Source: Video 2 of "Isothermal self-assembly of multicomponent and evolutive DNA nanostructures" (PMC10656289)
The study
The authors mix DNA strands in a magnesium-free NaCl buffer at constant temperature, without heating and cooling, and examine how they assemble. An origami is a long M13 scaffold strand folded by many short staple strands.

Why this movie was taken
To follow one origami over time. Sharp-triangle origamis made without the staples of one side (Λ shape, with a free M13 fragment) were anchored by cholesterol to a DOPC lipid bilayer on mica. Staples for the missing side were added at t = 0. No cells are present. Tapping-mode AFM in liquid, about 26 °C, 100 mM NaCl, 1 mM EDTA; colour shows height (scale 0–10 nm, then 0–7 nm after 47 min). Single panel, 375 × 375 nm crop around origami "B" of a larger movie; 68 frames, on average one per 3 min over 223 min. No printed clock; one figure gives a 237 min time point, so exact times are unsure. Pixel resolution changed after 41 min; buffer was added at 63, 144 and 161 min, and more staples after 170 min.

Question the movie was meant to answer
Does the shape of this origami change after the staples are added, and if so, where and in what order?

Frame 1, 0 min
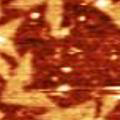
The system is a DNA nanostructure with part of its folding programme withheld. A long M13 strand is held in shape by short staples, each pairing with separate stretches of the scaffold and pulling them together into a flat sheet of parallel helices. Here two sides of a sharp triangle are folded into a Λ, while the scaffold for the third remains single-stranded, flexible and negatively charged. Cholesterol anchors hold the structure on a fluid DOPC bilayer, which probably lets it slide and pivot. With EDTA removing magnesium, sodium alone screens the repulsion between helices; this should keep staple binding reversible enough for misfolded contacts to be corrected. The experiment asks whether staples that have just been added can capture the loose scaffold and fold the missing side at constant temperature.

At the start, origami B stands above the bilayer as a Λ near the edge of the field: an upright arm and a longer lower arm meet at one corner, and their free ends face a large patch of membrane that no continuous sheet crosses. The end of the lower arm lies against a neighbouring Λ. The arm ending in a short foot farther above belongs to another origami. B's free M13 is not resolved as a strand. Some of the small raised spots between its arms could be coiled scaffold, but aggregates are equally possible.

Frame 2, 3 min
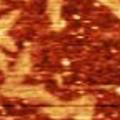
The staples have not yet built a visible third side on origami B. Its two arms keep their shape, and the membrane between them carries no new continuous sheet. Most of the displacement is shared across the field and is probably drift. One change is local: a separate piece of folded DNA that lay beside the vertex of the Λ below B, across a narrow slit, is gone. This fits weakly held origamis sliding on the fluid DOPC or leaving it.

The small raised material is more changeable. A short, bent ridge now stands just above the outer end of B's lower arm, where separate spots lay before. Loose scaffold that coils and uncoils there, perhaps with a few staples bound, could do this; so could aggregates or strands moving while the tip scans. The short foot on another origami's arm, farther up, also reaches less far sideways, so such changes are not special to B. Staple binding may already have begun, since a few short duplexes would not yet hold the scaffold as a flat sheet.

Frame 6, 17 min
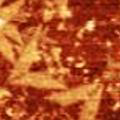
The missing side's scaffold is probably beginning to take up staples, though no flat third side has formed. Origami B is still a Λ whose two arms meet at one corner, and a strip of bare membrane now separates its lower arm from the neighbouring Λ below.

Between B's arms, the small bent ridge first becomes a taller clump, then thin strands by about 10 min, one ending in a knob, then a ragged mesh at 13 min and thicker clumps at 17 min. The parent movie's printed clock reads 9 and 17 min for the last two scans, so that step is longer than the others. The clumps join the outer half of the lower arm and, with a bulge on the other arm's inner edge, nearly enclose a pocket of membrane near the corner. Single-stranded M13 is too flexible to resolve well; paired stretches would be stiffer and taller, and staples bridging distant stretches would gather them into clumps.

Scanning also became cleaner, and small particles multiplied elsewhere, so sharper imaging or adsorbed strands may contribute. Still, the mesh's persistence between the arms favours early, disordered folding.

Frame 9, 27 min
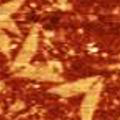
The scaffold between B's arms appears to be gathering onto one of them, though it is not yet folded into a side. The loose clumps draw together on the outer half of the lower arm. By 23 min they form a thicker mass, with a thin stalk leading to a tall particle, and by 27 min a compact lobe surrounds a small hole. The bulge on the other arm has meanwhile gone, leaving a straight inner edge, so it was a passing contact and the pocket it helped enclose has opened.

The lobe sits near the free end of the lower arm, where the missing side should join. Staples bound there could be reeling in nearby scaffold while weaker contacts elsewhere let go, as reversible pairing in sodium allows. A compact misfold or adsorbed DNA would look similar. Spots and a short strand remain near the other arm's tip, but no continuous bridge joins the two ends. The neighbouring Λ keeps its shape and gains no such lobe, so this change is local to B.

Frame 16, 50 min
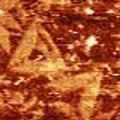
Origami B closes into a triangle as the third side takes shape between its free ends. The lobe on the lower arm first loosens into a ragged clump with threads toward the upper arm at 33-37 min, then gathers again by 40. The short strand by the upper arm's tip, present at 27 min, is by 40-43 min a thin, straight rod pointing at that lobe. Its stiffness suggests that staples have paired with scaffold there. By 47 min the gap holds a ragged band, and by 50 min an outer rail runs from tip to tip. A second, inner band lies beside it across a narrow slit, and together they enclose a triangular window of membrane. The parent movie's printed clock puts these last two scans earlier, at 39 and 44 min.

Folding therefore probably advanced from both ends. The slit may be scaffold still lacking its cross-linking staples. The lower arm's outer half stands taller from 40 min, before the height scale changed, so DNA may be stacked there, perhaps misfolded. The neighbouring Λ below gains only a short, detached band in its opening from 47 min, so closure is not synchronous.

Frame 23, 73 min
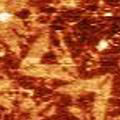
Origami B keeps its triangular outline while the third side remains only partly knitted together. From 53 to 60 min a side still runs between the free ends and the central window persists, but the slit between outer rail and inner band does not close. Scaffold is probably paired along much of this side while some cross-linking staples are absent or keep exchanging.

Consolidation is clearest where the new side meets the lower arm. The tall excess along that arm's outer half levels at 53-57 min, returns at 60-67, and is gone again at 70-73, so the stacking I suspected at 50 min is loose and reversible. A small hole marks this corner at 60, 70 and 73 min, like those at B's opposite lower corner and the neighbour's vertex, suggesting a proper joint.

B's top blurs in the 67 min scan, which the parent movie's clock places at 63 min, as buffer is added; it reappears by 70, and by 73 min the side near that tip is a broken strand beside a wider gap. That end may be weakly held, though scanning is also poorer. The Λ below still lacks a full side, but a short band stays inside its opening from scan to scan.

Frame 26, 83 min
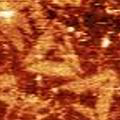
Origami B's third side is now firm at its lower-arm end but still loosely held at the upper tip. In the sharp scan at 77 min, a straight outer edge runs unbroken from tip to corner around a small central window, so the broken strand at 73 min was not a lasting loss of the side. By 80 min a gap separates the rail's upper end from the tip again, although DNA spans from the new side to the upper arm just above the window, and the half nearer the lower arm stays broad and joined.

This pattern suggests that staples cross-link the lower half well, whereas the last contacts at the tip are few and form and break within minutes, or are pulled apart by the scanning probe. At 83 min the triangle persists, but streaky scanning leaves that junction unreadable; a tall particle near it could be adsorbed DNA.

The band in the neighbouring Λ below now slants across its opening and meets the end of one arm, while the other arm's end stays free. It may be starting its own third side, more slowly than B.

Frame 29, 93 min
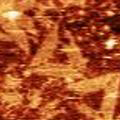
Origami B's third side is folded along most of its length, but its last contacts at the upper tip still come and go. By 87 min the outer rail reaches the tip again. In the cleaner scan at 90 min the lower two-thirds or so of the side is one broad sheet with no long slit, so staples have probably cross-linked the rail and inner band there. Above this the rail narrows to a thin strand beside a small hole, and the sheet's inner edge reaches the upper arm, separating that hole from the central window.

By 93 min that contact and the tip junction are gone: the side ends in a tapering strand, with a gap separating it from the upper arm, while its lower end stays joined. The tip end probably lacks staples or binds only weakly, so it frays reversibly. Scanning is rougher again, and the probe could be pulling it apart.

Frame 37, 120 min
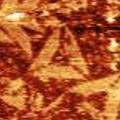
Origami B's third side has settled into a compact, tapered sheet, leaving the seam with the upper arm as its main unfinished part. By 97 min the new side is broad and continuous along its lower half, so its staples probably hold neighbouring helices together there. Its upper end falls short of the tip at 97 min, briefly joins the upper arm there at 103, stands apart at 107, and lies close again at 116. By 120 min its straight outer edge runs almost to the tip, but a narrow slit still connects the central window to that corner.

A sharp triangle's sides are trapezoids, so the taper I blamed on missing staples at 93 min is partly by design; the open slit is better evidence for missing or weak bridging staples. At the lower-arm corner, a slit and hole mark a seam that stays closely apposed.

The band that has lain in the opening of the Λ below since about 47 min is now a straight side joined to one arm, and by 116 min it nearly meets the other. This origami is probably folding the same missing side later than B, though another piece of DNA lying there is not excluded.

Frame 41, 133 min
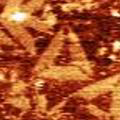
Origami B bridges its last seam for two or three scans, and its three sides look nearly equivalent. By 123 min the third side's outer edge meets the upper arm at the tip, although a slit still runs down toward the window. By 126 min DNA bridges that slit, leaving a small hole at the tip and a clean triangular window below. The new side is then about as broad and even as the others, and each corner carries a small hole. Earlier contacts here, near 90 and 103 min, were lost within a scan and were less regular; this matching geometry favours designed staple bridges over chance contact.

The bridge persists at 130 min, but by 133 min the window stretches upward again and only thin material separates it from the tip hole. Streaky scanning may exaggerate this, yet the seam is probably not locked, with few staples or staples that exchange. The neighbouring Λ below keeps its band, with a gap remaining at one end.

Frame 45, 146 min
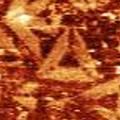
Origami B's upper seam closes once more and then reopens, so it has not locked. At 136 min DNA again bridges the third side to the upper arm, leaving a small tip hole above a neat window. By 140 min a slit runs from the window almost to the tip, where only a thin cap joins the two sides. At 143 min the slit is narrower, but by 146 min it is open again, with low, ragged material inside that could be partly paired or mobile scaffold.

Reopening preceded the buffer addition at 144 min, so dilution did not start it, though added buffer or the scanning probe could contribute to the later state. A few exchanging or missing bridging staples are the likelier cause, because the lower half and lower-arm corner stay joined throughout.

An arm of another Λ, above and beside B, still points at B's opposite side, where its end has lain close for most of the past hour. The gap between them shows no fusion, which fits origamis crowded side by side on the bilayer.

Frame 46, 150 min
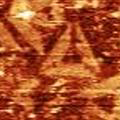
Origami B keeps its closed outline, but the upper seam stays unlocked. The slit present at 146 min still runs from the central window almost to the tip, with only thin material joining the two sides there. Low, uneven DNA still lies in its lower part, and the third side's inner edge bulges slightly toward it. This could be scaffold or partly paired strands trying out contacts across the seam, but the scan is too streaky to call it a bridge.

The rest of the new side stays straight and joined to the lower arm, and the hole at B's opposite lower corner persists. Buffer added at 144 min has therefore not visibly loosened the folded part, so the weakness remains local to the last few bridging contacts, where staples are probably missing or exchanging.

The neighbour's arm still tapers to an end beside B. The two outlines stay distinct, which suggests loose contact on the bilayer rather than pairing.

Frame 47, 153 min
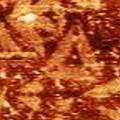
Origami B closes its upper seam again. DNA now bridges the third side to the opposite arm just below the tip, where at 150 min a slit ran from the central window almost to the corner. The bridge separates a small tip hole from a triangular window, much as at 126 and 136 min. Holes also mark both lower corners, so the three joints look alike again.

Return to the same arrangement suggests that scaffold and bridging staples re-form designed contacts rather than sticking at random. The low DNA in the slit at 150 min may have been part of this bridge, but streaky scanning could have hidden a contact. Closure within about 3 min, after the buffer addition at 144 min, shows that dilution did not prevent rejoining. Given earlier reopenings, the seam cannot yet be called locked.

A small spot inside the window is probably a loose strand or adsorbed particle. The neighbour's arm remains distinct from B.

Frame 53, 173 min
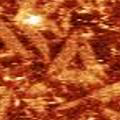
Origami B's upper seam opens for most of this interval, then closes again. The bridge seen at 153 min is gone by 156, and a slit separates the third side from the upper arm up to the tip at 156-163 min. Opening began before buffer was added at 161 min, so that dilution was not its trigger. The slit narrows by 166-170 min, and by 173 min DNA spans it again, leaving a small tip hole above a smaller window.

The parent movie's clock reads 168 and 171 min for the last two scans, so the seam was already narrowing before more staples were added after 170 min; the extra strands are not needed to explain this closure, though the scan is blurred.

The lower-arm joint shows a gap at 163 min and is rejoined, around a small hole, by 166. That scan coincides with the 161 min buffer addition on the clock, so a disturbed scan or brief loosening are both possible.

A thin strand runs on from the tapered arm of the neighbouring Λ below B. A rod-like piece has lain off that tip since about 113 min, so this may be the same loose DNA, perhaps partly stiffened scaffold.

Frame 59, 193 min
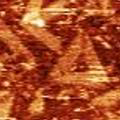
Origami B's upper seam is now bridged more consistently. DNA joins the third side to the upper arm from 176 to 183 min, with a small hole below the tip at 180-183. A narrow slit returns up to the tip at 186, but by 190-193 min DNA spans it again above a small window. Staples added after 170 min may have filled vacant bridging sites, though chance closure remains possible and one reopening means the seam is not locked.

The lower-arm corner, in contrast, grows taller from 180 min and stands as a block matching its outline at 186-190. Extra DNA may have stacked there, or the corner may have lifted from the bilayer; streaks at 193 min make its height uncertain.

The Λ above and beside B, with a tall spot at its vertex, also changes. A ragged band across its opening breaks up by 183 min and is gone by 186, so it was not a stable side; this is not the Λ below B, whose own band has mostly drifted out of view. The upper Λ's arm then swings against B by 193 min, consistent with pivoting on fluid lipid. The thin strand off the lower Λ's arm fades by 183 min, so it was not stably stiffened scaffold.

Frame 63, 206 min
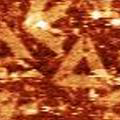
Origami B keeps its triangle while the upper seam still alternates between partly open and bridged. A narrow slit runs toward the tip at 196 min, DNA closes over it at 200, and the window lengthens into a broken slit at 203. By 206 min a broad bridge again separates a triangular window from small holes near the tip. Return to this arrangement fits designed staple contacts re-forming, but staples added after 170 min have not locked the seam.

The lower-arm corner is tall at 193-196 min, lower at 200, a raised block again at 203, and only partly raised at 206. Such quick reversals make lifting from the bilayer or a loosely stacked strand likelier than stable extra folding, though probe disturbance may contribute.

The upper neighbour's arm stays close to B without merging. A small tapered fragment below B's opposite lower corner, separate from the Λ whose arm lies below the joint, shortens by 200 min, tilts at 203 and is barely recognisable by 206. It probably slides or pivots on fluid lipid, though partial loss of loosely folded DNA would look alike.

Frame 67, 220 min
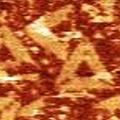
Origami B keeps its triangle, and its upper seam is bridged again. At 210 min the window still reaches up in a narrow notch toward a small hole at the tip. From 213 to 220 min DNA spans the seam and the window stays closed above, ending as a neat triangle. Staples added after 170 min may be holding more bridging sites, but runs of about 7 minutes were seen before and then broke, so the seam is not shown to be locked.

The lower-arm corner stays raised throughout, to varying degrees. This weakens my emphasis at 206 min on quick lifting and makes DNA stacked or bound there more plausible.

Around B, the origamis remain mobile. A folded arm lying against the upper neighbour's vertex is gone by 213 min, though the vertex stays tall. That Λ's arm comes to touch B's side, yet the outlines remain distinct. The small tapered fragment below B's opposite corner is clear again and tilts by 220 min, so its fading at 206 was not disassembly, and pivoting on fluid lipid fits.

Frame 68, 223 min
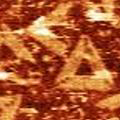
Origami B ends the movie as a closed triangle, with its upper seam bridged since 213 min. DNA still spans the seam between a small tip hole and a triangular window, and holes mark both lower corners. The bridge has now lasted about 10 min, the longest run yet. Staples added after 170 min may be stabilising it, but the movie stops too soon to show that the seam has locked.

The lower-arm corner stays raised yet joined around its hole, so extra DNA is probably stacked on a properly formed joint.

Nearby DNA remains mobile. The raised strand across the upper neighbour's opening disappears, leaving it open, and a narrow gap now parts its arm from B. Another arm's end, beyond B's opposite lower corner, splits into two thin strands, perhaps loosened scaffold or a streaked scan.

Over the whole movie, B's missing side formed roughly first, its lower-arm joint consolidated next, and the tip seam came last and least securely.

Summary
Each staple pairs with separate stretches of M13 and draws them together into a sheet of parallel helices. Without magnesium, sodium screens the helices' repulsion, and weak contacts can probably still exchange at about 26 °C. Origami B, anchored to fluid DOPC, begins as a Λ without a visible third side. Between 10 and 27 min, loose DNA appears between its arms and gathers into a lobe near the lower arm's free end. A stiff rod extends from the upper tip at 40-43 min, and by 47-50 min a ragged side spans the gap around a central window. The lower-arm joint shows its hole from about 60 min, its excess height settles by 70, and the side becomes a broad, tapered sheet by 90-120 min. The seam with the upper arm is touched briefly near 77-90 and 103 min, bridges cleanly at 126-130, then opens and closes repeatedly, both before and after more staples were added after 170 min. It stays bridged from 213 min to the end at 223 min, while neighbouring origamis pivot and slide. These are label times; the parent movie's printed clock reads earlier, by up to 8 min before 60 min (39 and 44 for 47 and 50) and by 0-4 min afterwards.

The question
Yes: B changes from an open Λ to a closed triangle, and the change is confined mainly to the missing side and its two joints. DNA gathers at the lower arm first (10-27 min), a rough side spans the gap next (47-50 min; 39-44 on the clock), the lower joint and sheet consolidate (60-97 min), and the tip seam closes last and reversibly (bridged at 126-130, 136, 153, 173-183, 190-193, 200, 206 and 213-223 min).

The movie answers the shape change clearly and the order partly. Single-stranded M13 and individual staples are unresolved, and streaky scans and sampling every few minutes hide the molecular sequence. In the companion crops, origamis C and D also end as triangles, but clearly only near 200 and 180-190 min on the clock, so B's timing is not general.

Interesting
1. The tip seam opens and closes within minutes while the lower joint mostly holds. Missing or exchanging bridging staples could leave it weak. I am fairly confident of the reversals, less so of the cause, since the probe may pull it apart; in other work scanning disrupts even streptavidin-biotin bonds on DNA origami (PMC7496922). Varying tapping force, and omitting or lengthening the bridging staples, would separate these explanations.

2. Two neighbours differ from B and from each other. The Λ below gains a band in its opening from about 47 min, which joins one arm by 77-83 and nearly reaches the other by 116; it drifts out of this crop near 150 min, but the wider movie still shows it near 209 min without clear closure. The Λ above carries a ragged band that is gone by 186 min and ends open. Folding may start and finish at variable times, or some scaffolds may be trapped or damaged. The difference is clear, its cause a guess. Measuring closure times in many origamis, with labelled staples, would test this.

3. B's lower-arm corner stands tall for much of the time after 180 min, though joined. Excess DNA may have stacked there, or the corner may have lifted. I am moderately sure of the height change. Washing away free staples, labelling them, or moving the cholesterol anchors could distinguish these.

